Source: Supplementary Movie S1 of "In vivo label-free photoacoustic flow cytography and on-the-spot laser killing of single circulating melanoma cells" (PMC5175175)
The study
The authors build a fast-scanning photoacoustic (PA) microscope that pulses tissue with two laser wavelengths and records the sound produced by light absorption, without labels. They use it to look for melanoma cells in the blood of living mice, and combine it with a therapy laser.

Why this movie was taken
It tests imaging alone, with the therapy laser off. About 10^6 cultured B16F10 mouse melanoma cells were injected through a jugular vein catheter into an anaesthetised adult female Swiss Webster mouse, and an artery-vein pair in the ear was imaged. Top: 532 nm, absorbed similarly by haemoglobin and melanosomes. Middle: 1064 nm, absorbed over 10 times more by melanosomes than by haemoglobin; drawn dashed lines mark vein (blue) and artery (red) edges. Bottom: both fused. The upper major vessel is the vein, the lower the artery. Colour bar: normalised PA amplitude, 0 to 1. Scale bar 100 µm. Volumes at 16.6 Hz (about 0.06 s per frame), played in real time. The printed clock, probably seconds after injection, runs from 117.72 to 213.36 s; 64 frames cannot cover this continuously, so it must jump.

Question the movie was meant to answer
What signal does each wavelength give in and around the two vessels, and does it change in position or brightness over time?

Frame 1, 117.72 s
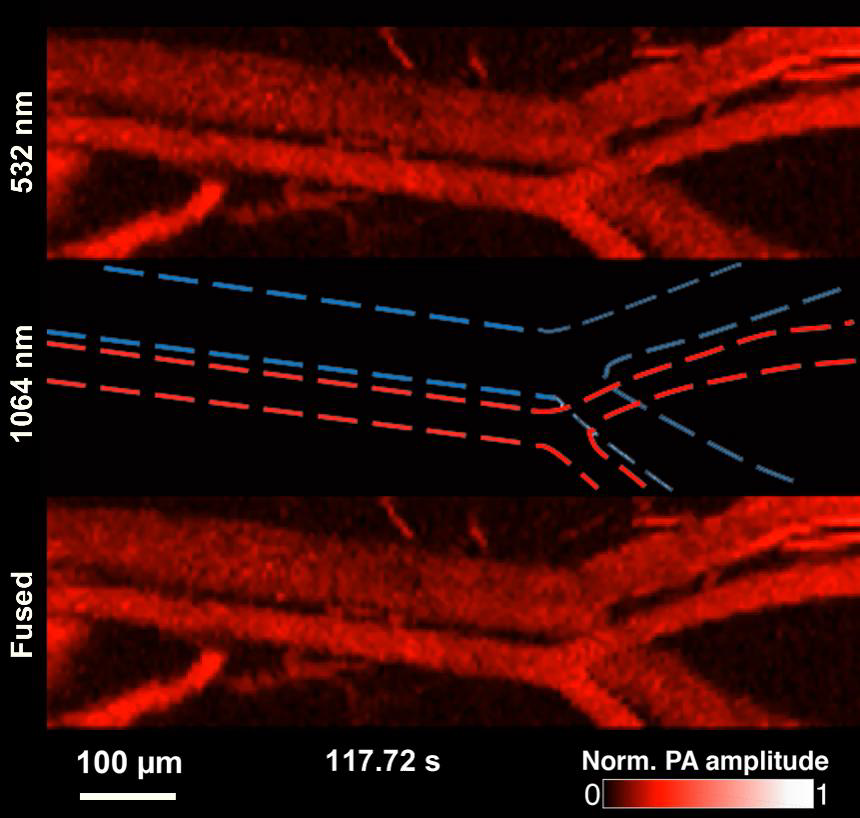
The ear's artery and vein carry blood side by side, and red cells packed with haemoglobin fill both, so at 532 nm the whole vessel lumens give signal. The artery, about 40 µm wide, delivers blood from the heart; the wider vein, about 70 µm, drains it. Both fork near the same place, where branches cross, and finer vessels run through the surrounding tissue. The artery's stronger signal probably reflects depth, focus or red-cell packing more than oxygenation, since oxy- and deoxyhaemoglobin absorb similarly near 532 nm.

The experiment asks whether melanoma cells travel in this blood. Cells injected into the jugular vein must pass the right heart and the lung capillaries before reaching the ear artery. B16 cells are generally wider than capillaries, so many probably lodge in the lungs, and those reaching the ear vein must also cross the ear's microcirculation or a shunt. Melanosomes should reveal them at 1064 nm, where haemoglobin is nearly silent.

At 117.72 s both vessels are filled with blood, but the 1064 nm view is dark inside and outside the drawn edges, and the fused view matches 532 nm. No melanoma cell is detectable here at this instant. Faint speckle in the vein has no 1064 nm counterpart, and a single frame cannot show flow.

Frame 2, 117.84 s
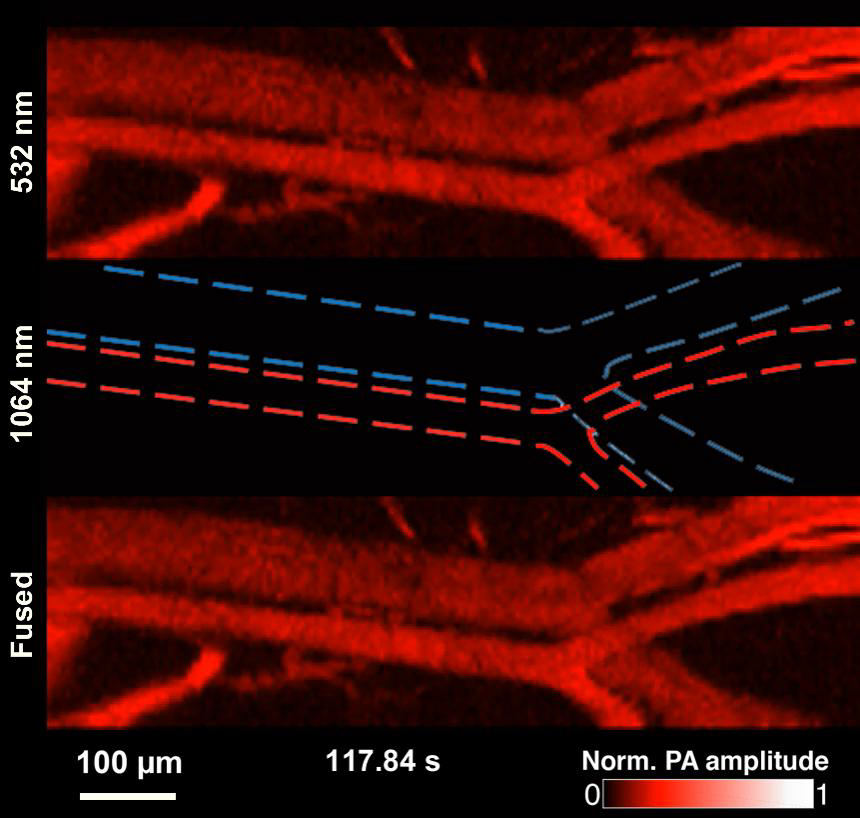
Blood continues to fill both vessels, and no melanoma cell is detectable in them: 0.12 s (about two volumes) later, 1064 nm is still dark within and around the drawn edges, and the fused view still carries only the haemoglobin pattern. The artery, vein and their branches keep the same widths and course, so neither vessel wall visibly constricts or dilates, as expected over a fraction of a heartbeat or so.

The brightest 532 nm grains in the vein stay exactly where they were, but at half strength, while the rest of the speckle changes. Each 532 nm image appears to be blended with the one before, so a grain that lingers for one image is not a cell holding still. Blood in vessels of this size moves and would rearrange its red cells between volumes, but detection noise would look similar, so the speckle is not evidence of flow. The dark 1064 nm view still gives a useful baseline: densely packed red cells alone produce no visible signal there.

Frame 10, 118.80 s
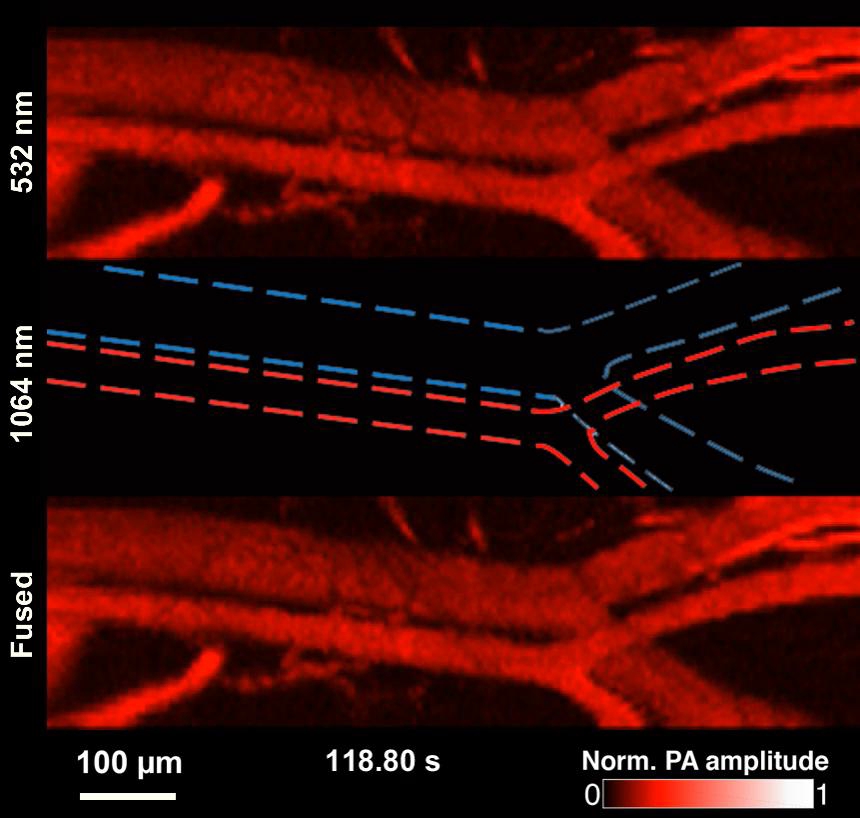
A melanosome-rich particle, most likely an injected B16F10 cell, is now passing through the ear artery. A strong, compact 1064 nm signal, about 13 by 8 µm, appears just inside the vein-facing wall at 118.32 s. At 118.68 s a weaker one, about 7 µm across, lies at nearly the same depth from that wall but about 140 µm closer to the fork, which is downstream. Neither stands out at 532 nm, where surrounding haemoglobin absorbs too.

One cell linking the two sightings would average about 0.4 mm/s. In a mouse skin vessel, injected tumour cells have averaged under 1 mm/s, slowest near the wall (PMC3908955), so a single cell hugging the vein-facing side fits well; two cells cannot yet be excluded. If it is one, it was in view but undetected at 118.44 and 118.56 s. Tumbling, so that its melanosomes face away, or a shift in depth could cause this, and the change in brightness too. The dark view at 118.80 s therefore does not mean that the artery is clear.

Arrival by the arterial route suggests that the cell has crossed the lungs. The vein shows no 1064 nm signal.

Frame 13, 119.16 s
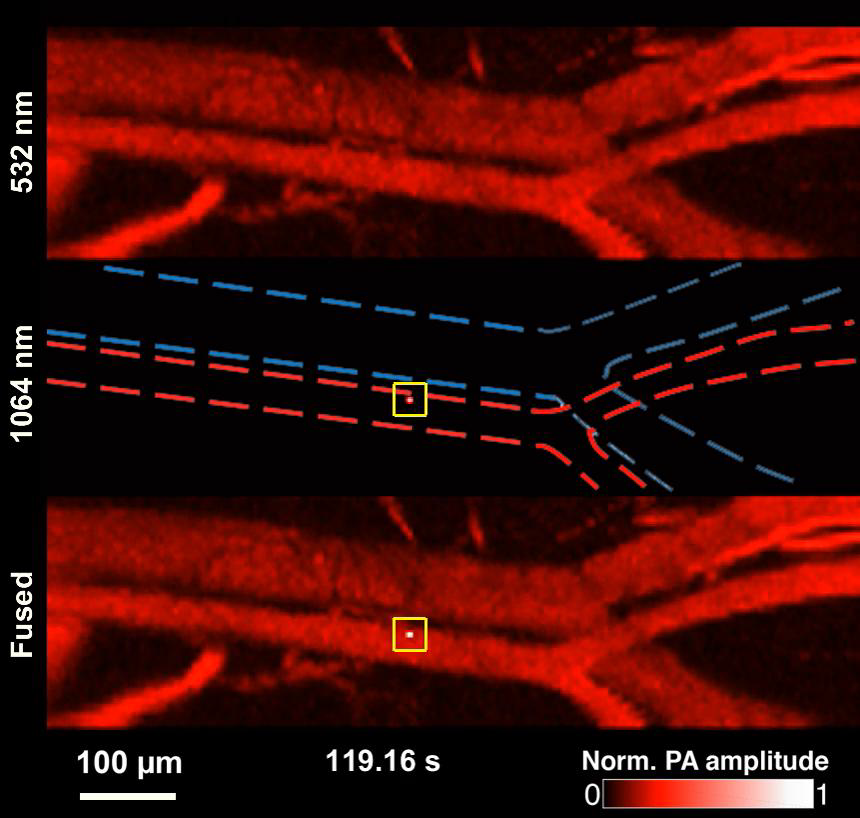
The ear artery is probably carrying the same B16F10 cell onward. At 118.92 and 119.04 s the vessels are silent at 1064 nm; at 119.16 s a compact signal, about 7 by 5 µm, again lies in the vein-facing part of the lumen, roughly 150 µm before the fork. The surrounding haemoglobin again hides it at 532 nm.

This place is nearly 150 µm downstream of the 118.68 s sighting. One cell would have averaged about 0.3 mm/s, close to the pace between the first two sightings, and it is still only some 12 µm inside the vein-facing wall. Three sightings in downstream order, at similar speed and along the same side of the stream, favour one cell that is detected intermittently over separate arrivals. A new cell entering from the edge of view since 119.04 s would instead need at least 3 mm/s, a much greater speed than the sightings otherwise require.

The vein still shows no melanoma cell, and vessel widths are unchanged.

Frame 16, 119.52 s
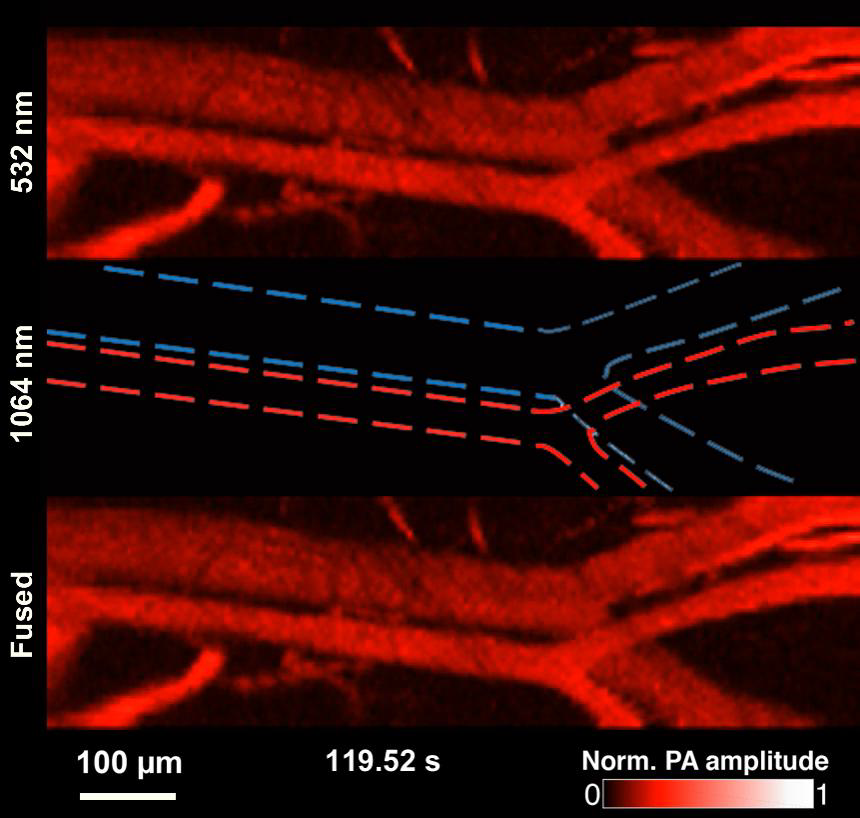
The artery carries the melanosome-rich cell a short step farther. At 119.28 s the 1064 nm signal lies about 20 µm nearer the fork than at 119.16 s, still in the vein-facing half of the lumen. It is brighter and broader, roughly 15 by 11 µm. At 119.40 and 119.52 s no signal is detectable.

Two successive images this close are best explained by one B16F10 cell moving at about 0.2 mm/s, somewhat slower than its earlier average of 0.3-0.4 mm/s. Contact with the wall or the pulse of arterial flow could vary its speed. Tumbling or a better depth could explain why it brightens at the same time.

At that pace the cell could not have left the view by 119.40 s, since even the fork is more than 130 µm ahead. It has more likely turned or moved in depth so that its 1064 nm signal fell below what the display shows. A sudden acceleration or a second cell is possible but less economical. The vein still shows no melanoma cell.

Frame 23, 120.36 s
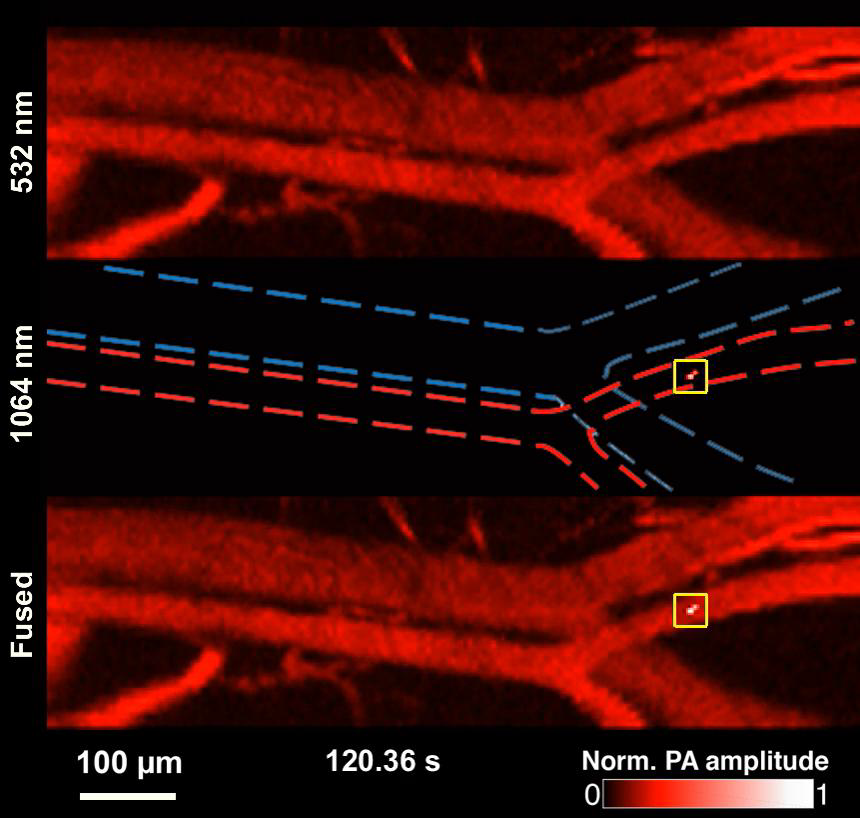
The melanosome-rich particle, probably still the same B16F10 cell, reaches the fork and is carried into an arterial branch. At 119.64 s a small, compact 1064 nm signal lies about 50 µm before the fork and some 17 µm inside the vein-facing wall, 120 µm downstream of its place at 119.28 s (about 0.3 mm/s). It then goes undetected for five images. At 120.36 s a signal appears near mid-lumen, well along the upper branch, at least 160 µm farther on (about 0.2 mm/s). This cell is heading for the capillary bed that branch feeds.

Across the sightings so far the signal advances only downstream, at roughly 0.2-0.4 mm/s, while drifting gradually from the vein-facing wall toward mid-lumen. That smooth course is hard to obtain from unrelated arrivals, although the long gap before the branch leaves room for a second cell.

The branch signal is about 15 by 7 µm and uneven, perhaps from patchy melanosomes, a stretched cell, a touching pair, or movement during the scan. The vein still shows no 1064 nm signal.

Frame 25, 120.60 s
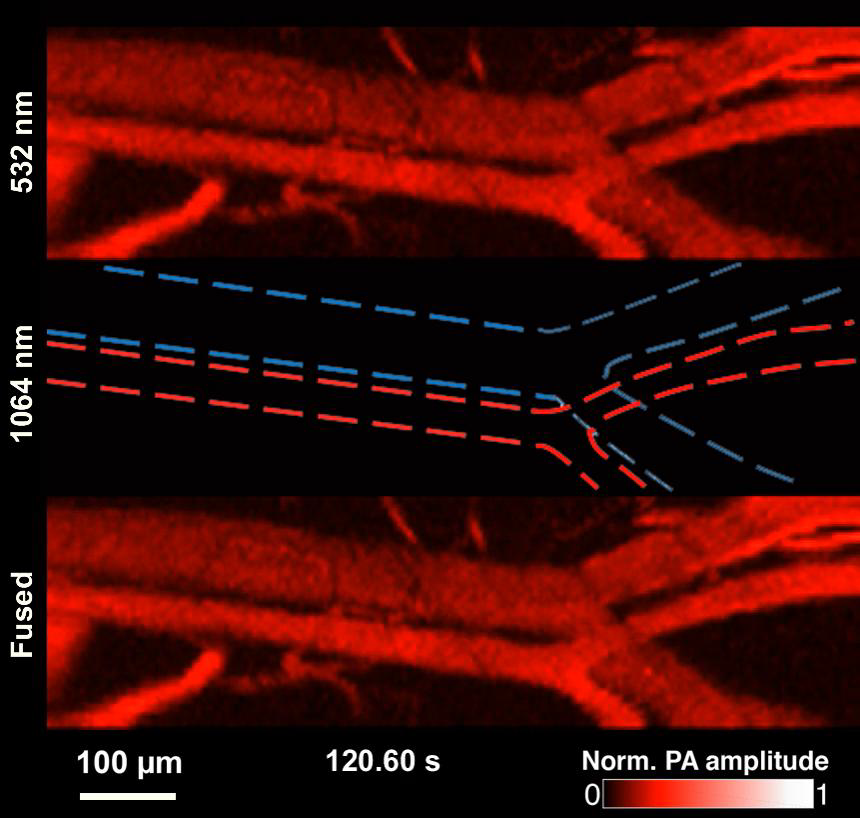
The arterial branch carries the B16F10 cell about 30 µm farther from the fork, while the ear vein gives its first 1064 nm signal. At 120.48 s the arterial signal is smaller, about 8 µm across, and has moved downstream at roughly 0.24 mm/s, matching its earlier pace. From its first sighting it has covered at least 620 µm in 2.16 s, an average near 0.3 mm/s. It is undetected at 120.60 s, although at that speed it should still be in view, so its signal has probably dropped again rather than left.

In the same image a compact signal about 8 µm across lies in the lower venous branch; by 120.60 s it is not detected. It is a different particle, since both appear in one volume. If it is a B16F10 cell, it has probably crossed the ear's capillaries or a shunt and is draining toward the venous trunk. A single detection could still be noise.

A 532 nm grain about 55 µm nearer the trunk appears at 120.48 s and lingers, fainter, at 120.60 s. Blending of successive 532 nm images explains the lingering, so it does not show something held in place.

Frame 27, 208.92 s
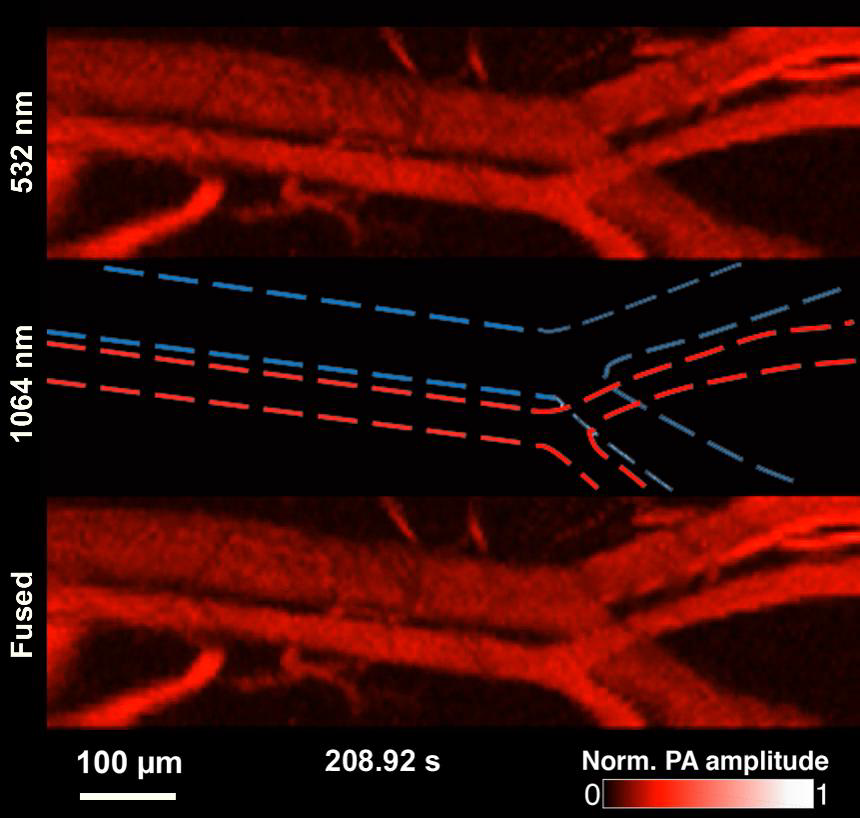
Blood still fills both ear vessels about 88 s later, and no melanoma cell is visible in either. At 1064 nm the artery, vein and branches are dark at 120.72 s and again at 208.92 s. The 532 nm image at 208.92 s still carries about half of the earlier one, so by itself it cannot show that the vessels kept their widths across the gap. The faint 532 nm grain in the lower venous branch is already gone by 120.72 s, so it was not a lasting deposit.

At its earlier pace the arterial cell would still be in its branch at 120.72 s, so darkness there more likely means missed detection than clearance. The movie then skips 88 s. Blood in a mouse typically circulates in several seconds, so surviving cells could have made many circuits unseen, and lungs or other capillary beds may have trapped others. The jump also breaks any link between particles seen before and after it. The ear's finest capillaries cannot be judged here.

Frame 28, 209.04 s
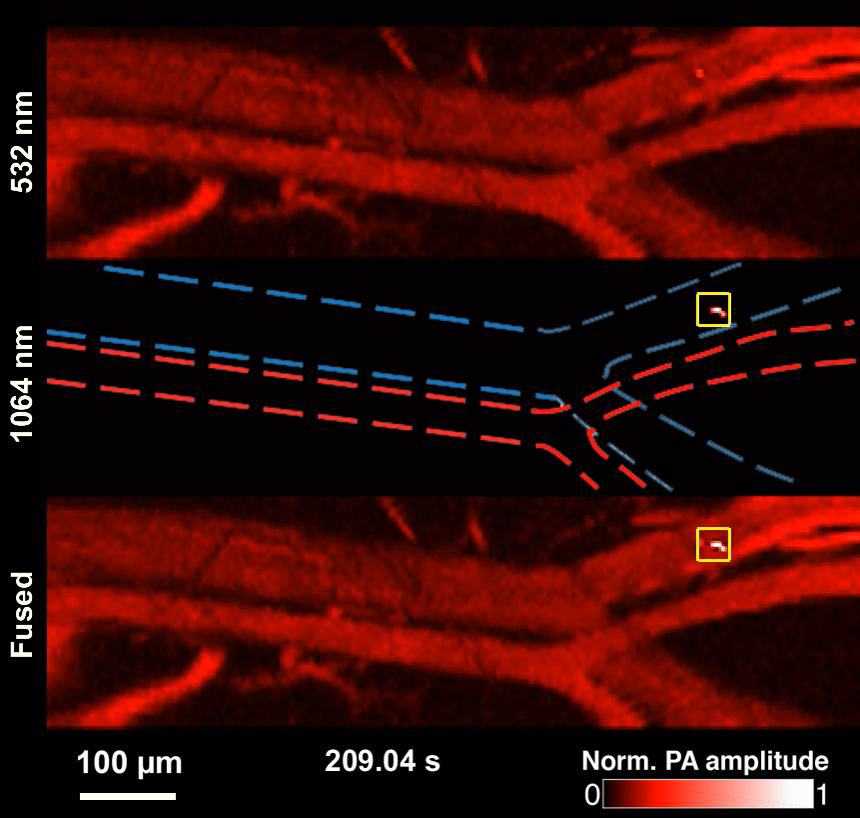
The ear vein is now carrying a melanosome-rich particle, probably a B16F10 cell that has come through the ear's capillaries or an arteriovenous shunt. At 209.04 s a strong 1064 nm signal, which the authors box, lies near mid-lumen in the upper venous branch, about 130 µm from the fork. The branch was dark 0.12 s earlier. Blood may have just brought the cell in, or it may have been in view undetected, as probably happened repeatedly in the artery. One frame cannot show its direction, but the vein should drain toward its trunk.

The signal is about 17 by 8 µm and uneven, which fits one cell with patchy melanosomes, a small pair, or movement during the scan. It is larger than the venous signal at 120.48 s, so it makes cell passage into the vein more convincing. A bright 532 nm grain sits about 20 µm nearer the trunk and stands out well above the usual speckle. Melanosomes absorb at 532 nm too, so it may be the same cell displaced between wavelength readings, or a companion.

With new blood-filled images, both vessels keep their former widths. The artery remains dark at 1064 nm.

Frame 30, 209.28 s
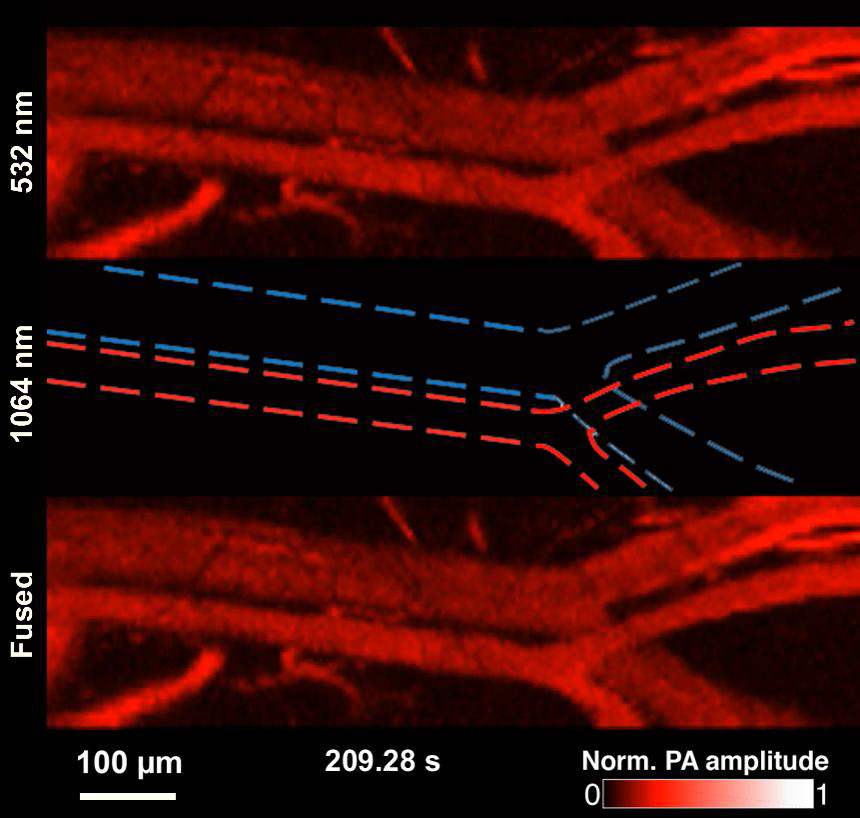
The vein is probably carrying the B16F10 cell toward its trunk, the expected direction of drainage. At 209.16 s the 1064 nm signal lies in the same venous branch, about 17 µm closer to the trunk and still near mid-lumen. By 209.28 s it is not detected.

Two successive signals this close, both large and two-part, are most simply one cell or touching pair moving at about 0.15 mm/s. Its outline tilts differently in the second image, suggesting tumbling, although movement during the scan could do the same. Leaving through the trunk by 209.28 s would need more than 5 mm/s, so the particle has probably stayed in the vein and lost its signal by turning or changing depth, as the arterial cell seems to have done.

The 532 nm grain stays put while the 1064 nm signal shifts onto nearly its level along the vein, then vanishes. Because successive 532 nm images are blended, the grain was really recorded once, at about 209.04 s, and its apparent stillness says nothing about arrest. It lies along the particle's course, which favours the same cell or a close companion.

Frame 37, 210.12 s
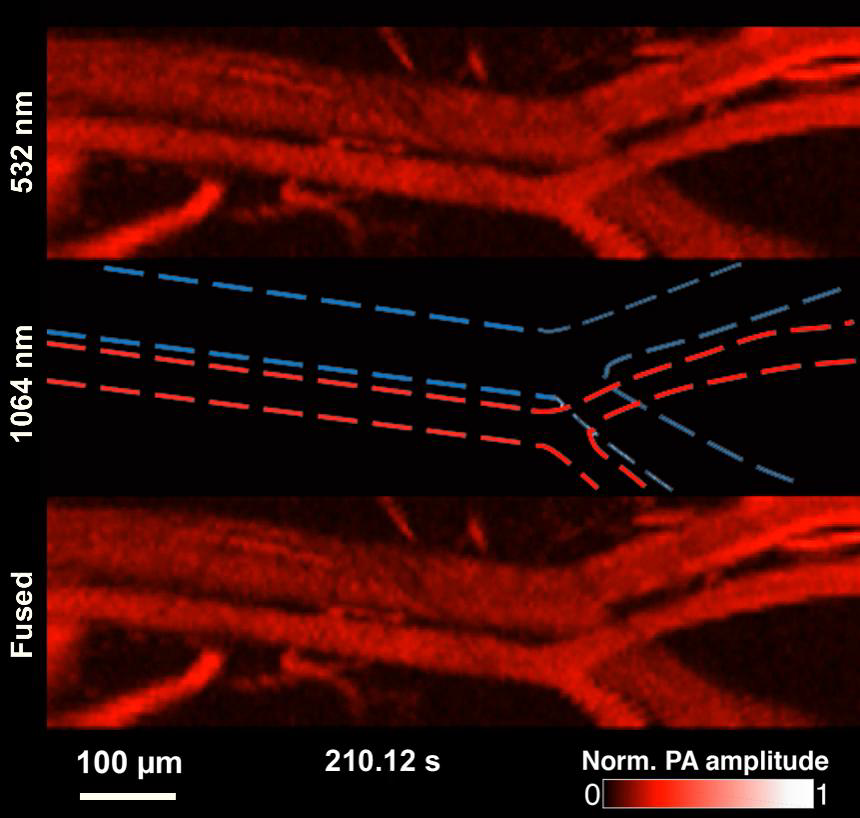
The ear vein drains the B16F10 cell out of its branch and into the junction with the trunk, while a second particle passes farther downstream. At 209.40 s a boxed 1064 nm signal lies in the upper branch, 55 µm nearer the trunk than at 209.16 s. At 209.76 s another boxed signal, about 9 by 7 µm, lies where the branch joins the trunk, some 65 µm farther on. Both steps give about 0.2 mm/s, close to the earlier pace, so one cell seen intermittently is the likeliest reading.

At 209.64 s, between these sightings, a bright grain appears at 532 nm only, about 10 µm short of the 209.76 s position. Melanosomes absorb at 532 nm as well, so this may be the same cell when its 1064 nm signal was too weak to show; red cells or noise remain possible.

Also at 209.40 s an unboxed signal, about 8 µm across, lies near the outer wall of the trunk almost 600 µm downstream. Appearing in the same volume, it must be a separate cell, fragment or noise. It is not seen again. No 1064 nm signal is detectable from 209.88 to 210.12 s, and vessel widths are unchanged.

